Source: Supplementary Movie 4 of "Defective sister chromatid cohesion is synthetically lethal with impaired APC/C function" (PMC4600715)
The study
The authors use siRNA screens, drugs and live imaging in cultured human cells to ask how the strength of sister chromatid cohesion affects the response to reduced activity of the APC/C, the ubiquitin ligase that triggers anaphase and mitotic exit.

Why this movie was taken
It is one of a set of example movies of mitosis in RPE1 cells (human retinal pigment epithelial cells) expressing GFP-H2B, transfected with control siRNA or siRNA against APC3 (an APC/C subunit), ESCO2 (a cohesion factor) or both. The text ties this one to APC3 siRNA alone. It is the transmitted-light (DIC) view, in greyscale with no fluorescent marker; Supplementary Movie 3 is the matching H2B-GFP (chromosome) example, presumably of the same cell. Single panel. Imaging began two days after transfection, one frame every 3 min; the printed clock runs from 00:00 to 01:18, which fits hours:minutes. No scale is given for the movie.

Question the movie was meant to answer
How does a cell with reduced APC3 go through mitosis, how do its shape and contents change over time, and what is its fate?

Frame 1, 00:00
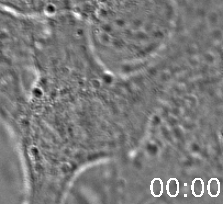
This is a sheet of RPE1 epithelial cells, and the cell of interest has probably had its APC3 partly removed by siRNA. In a normal division, the cell rounds up, breaks down its nuclear envelope and aligns its chromosomes on a spindle while cohesin rings hold sister chromatids together. Once every kinetochore is attached, the spindle checkpoint releases APC/C-Cdc20, which marks securin and cyclin B1 for destruction. Separase then cuts cohesin, Cdk1 activity falls, and the cell enters anaphase and divides. With less APC3, both steps should slow, leaving sister chromatids under spindle tension for longer. The experiment asks whether the cell still divides, and how late.

At this moment the cell is still flat and spread, but its nucleus is probably already entering prophase. In the matching H2B-GFP movie the nucleus is a large oval of mottled chromatin that fills the broad middle of this cell, where DIC shows only a smooth, low-contrast area. The coarser granules beside it are cytoplasmic organelles, and the smooth curved boundaries lie outside it, so they are cell margins. The rounded outline above belongs to a neighbour. Its blurred dark bodies carry no H2B-GFP signal, so they could be vesicles, or nucleoli of a cell without the reporter. I see no rounding, metaphase plate or cleavage furrow.

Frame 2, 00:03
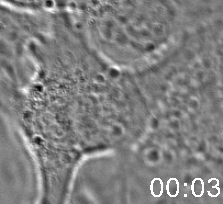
The central cell is pulling in its margins, probably as the start of mitotic rounding. In three minutes its left and lower edges have moved inward and become thicker and steeper, narrowing its lower end to a neck that still reaches toward the substrate. A thin boundary is now visible on the side facing its neighbour, and the granular cytoplasm looks coarser and more compact.

In other cultured cells, Cdk1-cyclin B1 dismantles focal adhesions at mitotic entry (PMC9106588), while RhoA drives actomyosin to stiffen the cortex. That would fit the speed here, although a migrating cell can also retract its edge. Mitotic entry comes before APC/C's anaphase role, so low APC3 need not slow this step.

DIC does not resolve the chromosomes, but in the matching H2B-GFP movie the chromatin is condensing into coarse strands inside a still smooth, oval outline. That favours prophase with a nuclear envelope probably still intact. The rounded outline above keeps its shape; it is probably the upper neighbour's margin.

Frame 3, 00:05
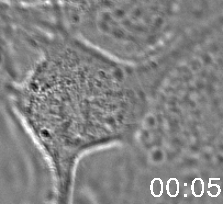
The central cell breaks down its nucleus while it is still rounding up, so it is now in early prometaphase. In the matching H2B-GFP movie the smooth oval of 00:03 has become a clump of separate condensed threads with a deep notch, and the area it covers has fallen by about a third. Nuclear envelope breakdown therefore most likely happened within this interval. In DIC the smoother patches and faint curved outlines of 00:03 give way to a streaky, granular texture across the cell centre, as expected once organelles and condensed chromosomes are no longer separated by an envelope.

The cortex now draws in on several sides at once, which also favours mitotic entry over a migrating cell retracting its tail. The left margin has swung inward, the lower neck has narrowed to a thin stalk, and a steep edge has formed against the neighbour above. The stalk and the pointed left corner probably mark adhesions that have not yet let go, while the right side remains thin and overlaps its neighbour. No metaphase plate is present.

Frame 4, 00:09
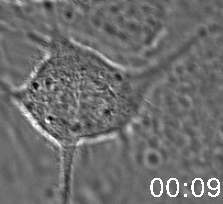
The cell is now well into mitotic rounding: the cortex is gathering cytoplasm into a compact, taller body and leaving thin arms where it still holds on. The tapering lower end of 00:05 has resolved into a body with a curved lower boundary and a narrow, nearly parallel-sided stalk, so cytoplasm has probably drained upward faster than the adhesion at the far end releases. The right side, thin and overlapping before, has pulled in to a clearer margin, with an arm trailing along the border with the neighbour above. In other cultured cells such arms become retraction fibres, which keep the rounded cell anchored, can help orient the spindle and guide respreading.

Inside, dark vesicles or granules lie mostly toward the periphery. A faint streak crosses the centre, but it is too weak to call a metaphase plate. Rounding is proceeding without obvious delay, as expected if reduced APC3 matters mainly later, at anaphase onset.

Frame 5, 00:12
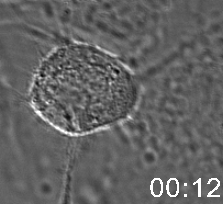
The cell has nearly finished rounding: its cortex now closes into a continuous curve, and the pointed attachments have let go or thinned to fibres. At 00:09 the margin was straight or curved inward between anchored corners, the shape of a contractile cell pinned by adhesions. Three minutes later it bulges outward almost all round, suggesting that most pinning points have released and internal pressure now pushes against a tense cortex. In other cultured cells, osmotic pressure and actomyosin tension together produce this change.

The left corner has shrunk to fine threads, and the lower stalk is now a thin strand below a smooth cell border. These are probably retraction fibres, still marking the old footprint.

Inside, granules surround a smoother patch left of centre. In the matching H2B-GFP movie this is where the chromosomes lie, gathered into a compact, irregular mass, so the patch is probably the spindle and chromosome region excluding organelles. The faint streak of 00:09 has not persisted in place, so it was probably not a metaphase plate. The cell is in prometaphase, with its chromosomes still congressing.

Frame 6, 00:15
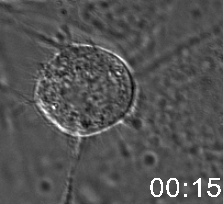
The cell brings its chromosomes together into a broad band while it completes most of its rounding. In the matching H2B-GFP movie the irregular mass of 00:12 has become an upright band across the cell centre, about 1.8 times as long as it is thick. This is a forming metaphase plate, still much thicker than the control cell's plate just before anaphase, which is about three times as long as thick. DIC does not show the band, but the smoother zone that now sits nearer the centre, with coarse granules mostly toward the periphery, coincides with it.

Cortical tension and internal pressure have pulled the slightly elongated body of 00:12 nearly circular. The long axis shortens by about a tenth, mainly because the left margin draws inward, while the side facing the right-hand neighbour smooths into an even, steep curve.

The upper left is the exception. Its margin stays ragged, with fine threads fanning outward, probably retraction fibres left as membrane withdrew from its adhesions. The lower strand still joins the cell through a small flared base, so it remains a physical tether. It is too early to judge any APC/C-dependent delay.

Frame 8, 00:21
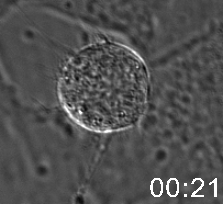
The cell gathers its chromosomes into a thick plate and then begins to lose that order, while its cortex settles into the near-spherical shape of mitosis. In the matching H2B-GFP movie the band is most compact around 00:15-00:18. By 00:21 it has tipped, its edges are splaying, and a separate thread strays toward the upper neighbour's side. This could be chromosomes leaving the plate, or a plate turning toward the viewer. DIC shows only that the smoother central zone of 00:15 is no longer distinct and granules fill the centre more evenly.

The cell's width falls by roughly a tenth while its height in the image barely changes, so the cortex is still drawing in the long axis. Its adhesive ties weaken too: the lower tether loses its flared base and becomes a thin, faintly beaded strand, although it still runs to a dark knob at its far end. Fine fibres persist at the upper left, and a smooth, organelle-poor area lies between the cell and its neighbours' margins, probably much of its old footprint.

About 16 to 18 minutes after nuclear envelope breakdown, this is within the roughly 29 minutes that RPE1 cells normally take to reach anaphase (PMC3149067), so no APC/C delay can be claimed.

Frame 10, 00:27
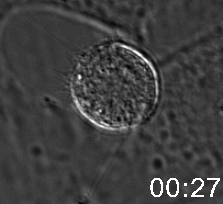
The chromosome array spreads out inside a cell whose outline stays round. In the matching H2B-GFP movie the area of condensed chromatin grows by almost half between 00:21 and 00:27, and rods now fan out toward the lower-left cortex while the other half of the cell shows only a blurred glow. The authors class this behaviour as chromosome scattering. Sister chromatids pulled apart by the spindle would look like this, but a plate tipping out of the focal plane could contribute, and H2B alone cannot show whether cohesion has failed. DIC gives no hint of it beyond a finer texture.

The cell shifts by roughly a tenth of its width toward the right-hand neighbour, faster in the first three minutes than in the next, while its width falls only slightly. Release of tension on the left, or an uneven pull from the remaining fibres, could explain this. The lower tether has faded to a barely visible line, although the knob at its far end stays put. Fine retraction fibres still fan out over the smooth footprint at the upper left.

The round cortex, without elongation or furrow, suggests Cdk1 remains active and APC/C has not yet driven exit. At about 22 to 24 minutes after nuclear envelope breakdown, a delay is not yet shown.

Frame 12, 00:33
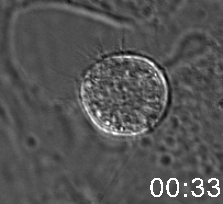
The cell stays in mitosis with its chromosomes spread, and the tense sphere drifts away from the upper neighbour and toward the right-hand one. In the matching H2B-GFP movie the rods still fan toward the lower-left cortex, with a few bright dots nearer the cell centre, and the array covers slightly more area than at 00:27. No plate re-forms and no two sets separate, so this is not anaphase.

The cell moves by about a sixth of its width. Bright granules near its left and lower edges keep their places relative to the cortex and the fan keeps its facing, so the body shifts without obvious rotation in the plane. A clear gap opens at the top, crossed by fine fibres that now run nearly straight toward the neighbour's border, probably retraction fibres drawn out as the cell moves. The lower tether remains as a faint line, so the cell is still anchored.

The neighbours stay mobile: the left one edges into the vacated footprint, and a rounded fold, probably a ruffle, appears on the right.

The cell is now slightly wider than tall, a difference of about 7% that grew mostly through a small loss of height. With the chromosomes unseparated, this is a shape fluctuation. About 30 minutes after nuclear envelope breakdown, a delay is possible but not shown.

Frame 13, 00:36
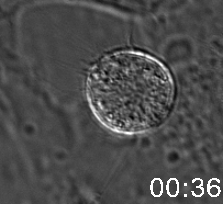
The cell is still held in mitosis as a tense sphere with its chromosomes spread, and the slight widening of 00:33 has not continued. Its width is almost unchanged while its height grows by about a twentieth, so the outline is rounder again. The matching H2B-GFP movie shows the same fan of rods along the lower-left side, facing a blurred glow in the other half, so no anaphase has begun. Cdk1 probably remains high and APC/C has not yet driven exit. In other work, chromatids that leave the plate as singles re-engage the spindle checkpoint (PMC3149067), which would hold back the little APC/C that remains, but this movie does not report checkpoint state.

The whole body moves a little further toward the right-hand neighbour, carrying the bright granules near its lower-left cortex with it. The upper neighbour's border retreats too, leaving the fibre between them longer, while the left neighbour advances further into the old footprint. The right neighbour's fold now looks like a closed ring, perhaps a circular ruffle or forming macropinosome.

About 31 to 33 minutes after nuclear envelope breakdown, the wait already exceeds the control cell's 21 to 26 minutes to anaphase, though one cell cannot prove a delay.

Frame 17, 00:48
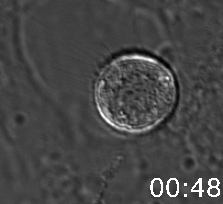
The cell waits in mitosis with spread chromosomes until 00:45, then draws them together at 00:48. In the matching H2B-GFP movie the rods fan along one side through 00:45. Three minutes later they form a compact, rounded array at the cell centre that covers about a quarter less area, and the blurred glow beside them is gone. The spindle has probably turned so that the array is seen nearly end-on, perhaps with some chromosomes regathering. In other cells, spindle rotation often follows chromosome scattering (PMC3149067).

In DIC the outline stays near-circular and shrinks by about 7% in both width and height in the same interval. That could mean the cell is becoming taller along the turned spindle, but the broader dark rim and finer texture suggest a focus shift too.

About 43 to 45 minutes after nuclear envelope breakdown, the wait is well beyond the control cell's 21 to 26 minutes and the usual 29 or so in RPE1 cells (PMC3149067). That fits low APC3 slowing securin and cyclin B1 destruction, although an unsatisfied spindle checkpoint would look the same here.

From about 00:42 a thick, beaded strand extends from the old knob toward the cell, while the line beyond it fades. Membrane pearling along the retraction fibre, or a neighbour's process following it, could explain this. The right neighbour's ring breaks up within minutes, favouring a transient circular ruffle.

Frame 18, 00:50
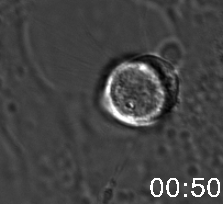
The cell abruptly loses its simple spherical form and probably enters anaphase, ending the long wait within one interval. In the matching H2B-GFP movie the chromosome mass in focus has contracted and moved by about a seventh of the cell's width toward the right-hand neighbour, leaving only a haze on the opposite side. That is what one departing chromosome set would look like if its sister set were moving out of focus, on a spindle tilted steeply out of the plane.

In DIC a granular rounded body about two-thirds of the former diameter sits inside a thick, steep rim, and a thinner crescent of cytoplasm with its own curved edge bulges beside it on the side toward which the visible chromosomes moved. The whole outline is about a tenth smaller in each direction. Early cytokinesis with one future daughter partly above the other explains both. A large cortical bleb, or shrinkage at the onset of cell death, could resemble the DIC view but would not explain the chromosome movement as well.

The remaining APC/C has therefore probably destroyed enough securin and cyclin B1, about 45 to 48 minutes after nuclear envelope breakdown, nearly twice the control cell's time. The beaded strand has shortened toward the old knob, which weakens the idea of a process growing toward the cell.

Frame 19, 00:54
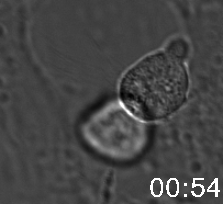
The cell has left mitosis and is dividing: the sphere has become two lobes of broadly similar size, with notches on both sides of their shared border. The right-hand daughter is sharp and granular while the other is blurred with a thick halo, so they probably lie at different heights, and overlap hides how far the furrow has closed. The matching H2B-GFP movie agrees: the right daughter holds a compact rosette of chromosomes at its centre, seen nearly end-on, while the left daughter has only a faint, out-of-focus glow. The chromosomes have been parted between the daughters along a tilted axis, although whether the sets are equal cannot be judged.

This fits the tilted anaphase I proposed at 00:50 and argues against cell death or bleb alone; the crescent was probably the emerging right-hand daughter. Residual APC/C has probably destroyed enough securin and cyclin B1 for Cdk1 activity to fall, freeing RhoA to build a contractile ring.

The dark clumps in the right daughter near the border lie outside the rosette, so they are organelles or overlap with its sister, not its main chromosome set. A rounded bulge, already beside the cell at 00:50, now caps the right-hand daughter's outer pole, probably a polar bleb relieving pressure. Reduced APC3 therefore seems to delay exit, not block it.

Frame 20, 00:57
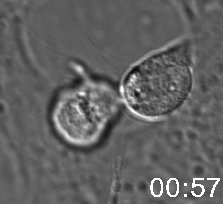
The contractile ring has closed almost completely: the daughters, pressed together and overlapping at 00:54, are now joined only by a narrow neck, probably around the compacted spindle midzone. The left daughter does most of the moving, shifting by about half its width away from its sister into the old footprint. From the first shape change at 00:50 to this neck takes about 7 minutes, so once the remaining APC/C triggers exit, cytokinesis seems to proceed briskly; the delay lies before anaphase.

Both daughters put out protrusions. The right one's round cap has become a granular cone tapering to the upper neighbour's border, suggesting early respreading there, so my polar bleb either filled and attached or was a spreading edge from the start. The left one extends a finger across its footprint, perhaps along retraction fibres, though a bleb is possible.

In the matching H2B-GFP movie each daughter now has its own chromosome mass. The right one is a tight ring with an open centre, as in a late anaphase set seen end-on; the left one is a round blur, brighter than at 00:54 but still far from focus. The irregular dark band across the left daughter overlaps this blur, but it is sharp where the chromatin is not, so it is more likely an organelle group or membrane fold.

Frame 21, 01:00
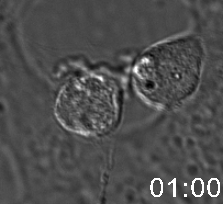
The daughters are now in telophase and starting to regain adhesion, drawing apart while probably still joined by a thin intercellular bridge. The left daughter has pulled the lobe that pointed at its sister into a compact, rounder body. Its thick halo has gone and its granules are sharp. In the matching H2B-GFP movie its chromosomes come into view as a bent bar in the same interval, so the daughter has probably settled to its sister's level. The right daughter's chromosomes remain a condensed ring. Blurred material still spans the narrow gap near the left daughter's upper side, so abscission cannot be called.

The finger of 00:57 has become an irregular, ruffled fringe along the left daughter's upper margin, which favours protrusive membrane over a single bleb. The right daughter's cone has broadened into a blunt edge and its lower margin has softened, consistent with respreading as Cdk1 activity falls and adhesions reform.

The dark band of 00:57 is gone although the left daughter's chromosomes are still condensed, which further weakens any link between them. The beaded strand again reaches toward the left daughter, so its shortening was not lasting.

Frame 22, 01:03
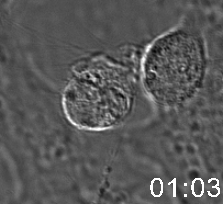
The daughters begin to rebuild their nuclei, and they do so differently. In the matching H2B-GFP movie the right daughter's ring loosens into a rounder, smoother mass, as chromatin decondenses and a nucleus re-forms. The left daughter's chromatin is drawn into three bright lumps around a dimmer centre, one set apart on the side away from its sister. Control daughters show single, compact masses at a similar stage, so this lobed nucleus suggests that the chromosomes did not gather evenly, perhaps a result of their earlier spreading.

The cortex keeps reorganising while material still spans the gap. The left daughter's ruffled upper fringe, a thin rim outside the round body at 01:00, now lies over a broad granular zone continuous with that body. Cytoplasm has probably flowed in behind the protruding membrane, the usual step from ruffling to respreading, although the fringe may simply overlap the cell. The right daughter draws in the pole that pointed at its sister, leaving a smooth, steep margin, while its opposite end still tapers toward the upper neighbour's border. The left daughter shifts the same way, so the gap barely widens.

A patch of small granules and vesicles remains at the upper side of the gap, where a bridge or midbody could lie, but DIC cannot show whether abscission has occurred. Fine fibres across the old footprint are sharp again, so focus has probably moved closer to the substrate.

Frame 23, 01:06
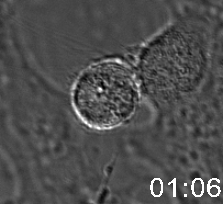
The daughters now behave differently: the right one flattens further into early G1, while the left one rounds up again. The left daughter's ruffled fringe and the granular zone beneath it have merged into a smooth, nearly circular body, edged on its upper side by a thick rim. This weakens my 01:03 reading that cytoplasm flowing behind the fringe meant respreading; the protrusion was probably a bleb or ruffle that cortical contraction has drawn back in.

The right daughter loses the steep margin facing its sister and becomes an even, finely granular, low-contrast area with a blurred lower edge. Flattening as adhesions reform fits this, though part may be focus. Its arm still reaches the upper neighbour's border.

The left daughter has moved about an eighth of its width toward its sister, closing the gap. Residual bridge tension or new cell contact could do this. Vesicular material persists at the junction, so abscission remains unresolved. The lower beads are joined in a thicker strand again, so complete breakup by pearling is not supported.

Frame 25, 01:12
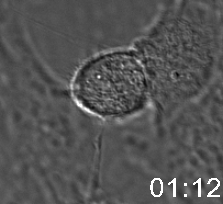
The left daughter now joins its sister in respreading, so its re-rounding at 01:06 was only a brief lag. Its circular outline lengthens toward its sister by about a tenth, and by 01:12 small corners have formed at the shared border and on its lower margin, where a softer, thinner edge appears. A cell that is regaining adhesions would be pulled out this way, as falling Cdk1 activity lets focal adhesions reform and the cortex relax. The thickened strand from the old knob now points almost directly at the lower corner, so the daughter may be re-attaching along this old tether, though a join is not visible.

The right daughter keeps flattening into a broad, low-contrast sheet. The sisters' rounded contact has become a longer, straighter border, which suggests cell–cell adhesion in addition to any bridge tension. The vesicular material at the junction is no longer distinct, but a bridge could be hidden beneath the overlap, so abscission remains unresolved.

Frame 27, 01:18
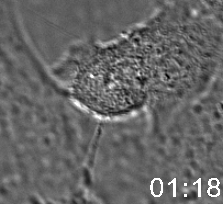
The left daughter breaks out of its rounded shape and spreads quickly over the old footprint, as expected when Cdk1 activity falls, cortical tension relaxes and Rac-driven actin protrusion takes over. At 01:15 only a faint ruffle lies outside its upper-left margin. By 01:18 the steep rim there has gone, granular cytoplasm has moved outward, and a thin, smooth-edged lamella reaches the left neighbour's border. Its lower margin stays steep, so spreading is polarised toward free substrate, not led by the lower corner as I suggested at 01:12. The old tether strand now seems to meet that margin, but does not widen.

The border between the sisters is no longer distinct. In the matching H2B-GFP movie two separate nuclei lie side by side: a smooth, round, decondensed one on the right and a brighter, lumpy, more condensed one on the left. The left daughter therefore lags in rebuilding its nucleus as well as in spreading. Overlapping thin cells probably hide the border, but furrow regression into one binucleate cell is not excluded, and abscission remains unresolved.

The movie thus ends with mitotic exit and respreading, after about 45 to 48 minutes from nuclear envelope breakdown to anaphase. This fits weakened APC/C delaying anaphase without blocking it: the single control cell took 21 to 26 minutes. One cell of each kind cannot prove that.

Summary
Mitotic cells round up by releasing adhesions and tensing the cortex. APC/C then ends mitosis by marking securin and cyclin B1 for destruction, which allows sister separation, cytokinesis and respreading. This RPE1 cell, probably low in APC3, was flat at 00:00, began retracting by 00:03 and settled as a sphere by 00:21, still tied to its old footprint by retraction fibres. It stayed a granular sphere until 00:48, drifting toward its right-hand neighbour. DIC hides its chromosomes, but the matching H2B-GFP movie of the same cell shows nuclear envelope breakdown at about 00:03–00:05, a thick plate at 00:15–00:18, then chromosomes spread through the cell from about 00:21 to 00:45 and regathered at 00:48. Anaphase probably began by 00:50. Two lobes were clear at 00:54, and a narrow neck joined the daughters at 00:57. The right daughter spread first and formed a smooth nucleus; the left formed a lobed one, re-rounded at 01:06, then sent a lamella over the old footprint by 01:18. Cohesion state and abscission were not resolved.

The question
The movie answers the fate clearly: the cell rounds up, waits as a sphere, divides into two lobes of broadly similar size (00:50–00:57), and the daughters respread with no sign of death. Nuclear envelope breakdown to anaphase takes about 45–48 minutes, against 21–26 in the control cell and about 29 reported for RPE1 (PMC3149067), while cytokinesis takes only about 7. This fits low APC3 delaying anaphase without blocking it. The inner disorder is invisible in DIC: the cell keeps a normal round outline while its chromosomes leave the plate. One cell of each kind cannot establish the delay or its cause, and an active spindle checkpoint would look the same. Later furrow regression is not excluded.

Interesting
First, the chromosomes spread within about 16–18 minutes of envelope breakdown. The authors class this as scattering, and loss of cohesion under spindle pull could cause it. But RPE1 cells held by CENP-E inhibition scattered only after about six hours (PMC3149067), this plate was never as thin as the control's, and the daughters later emerge at different heights, so a tilted spindle may contribute. I am confident of the spreading, not its cause. 3D imaging of kinetochore pairs and spindle poles would separate the two.

Second, the daughters differ: the right one flattens from 01:00 and its nucleus smooths, while the left re-rounds, spreads only by 01:18 and keeps a lumpy nucleus. Uneven chromosome segregation could link these, but so could height or adhesion. I am confident of the asymmetry, not of a link. Following daughter pairs with chromosome and adhesion markers, in control and APC3-depleted cells, would test it.

Third, the lower tether outlasts mitosis. It thins by 00:27, then a beaded strand reappears from about 00:42 and meets the left daughter by 01:15. In other cells retraction fibres guide respreading over the old footprint (PMC7614879), but this strand could belong to a neighbour, and spreading led elsewhere. Confidence is low; membrane labelling and laser cutting would test it.

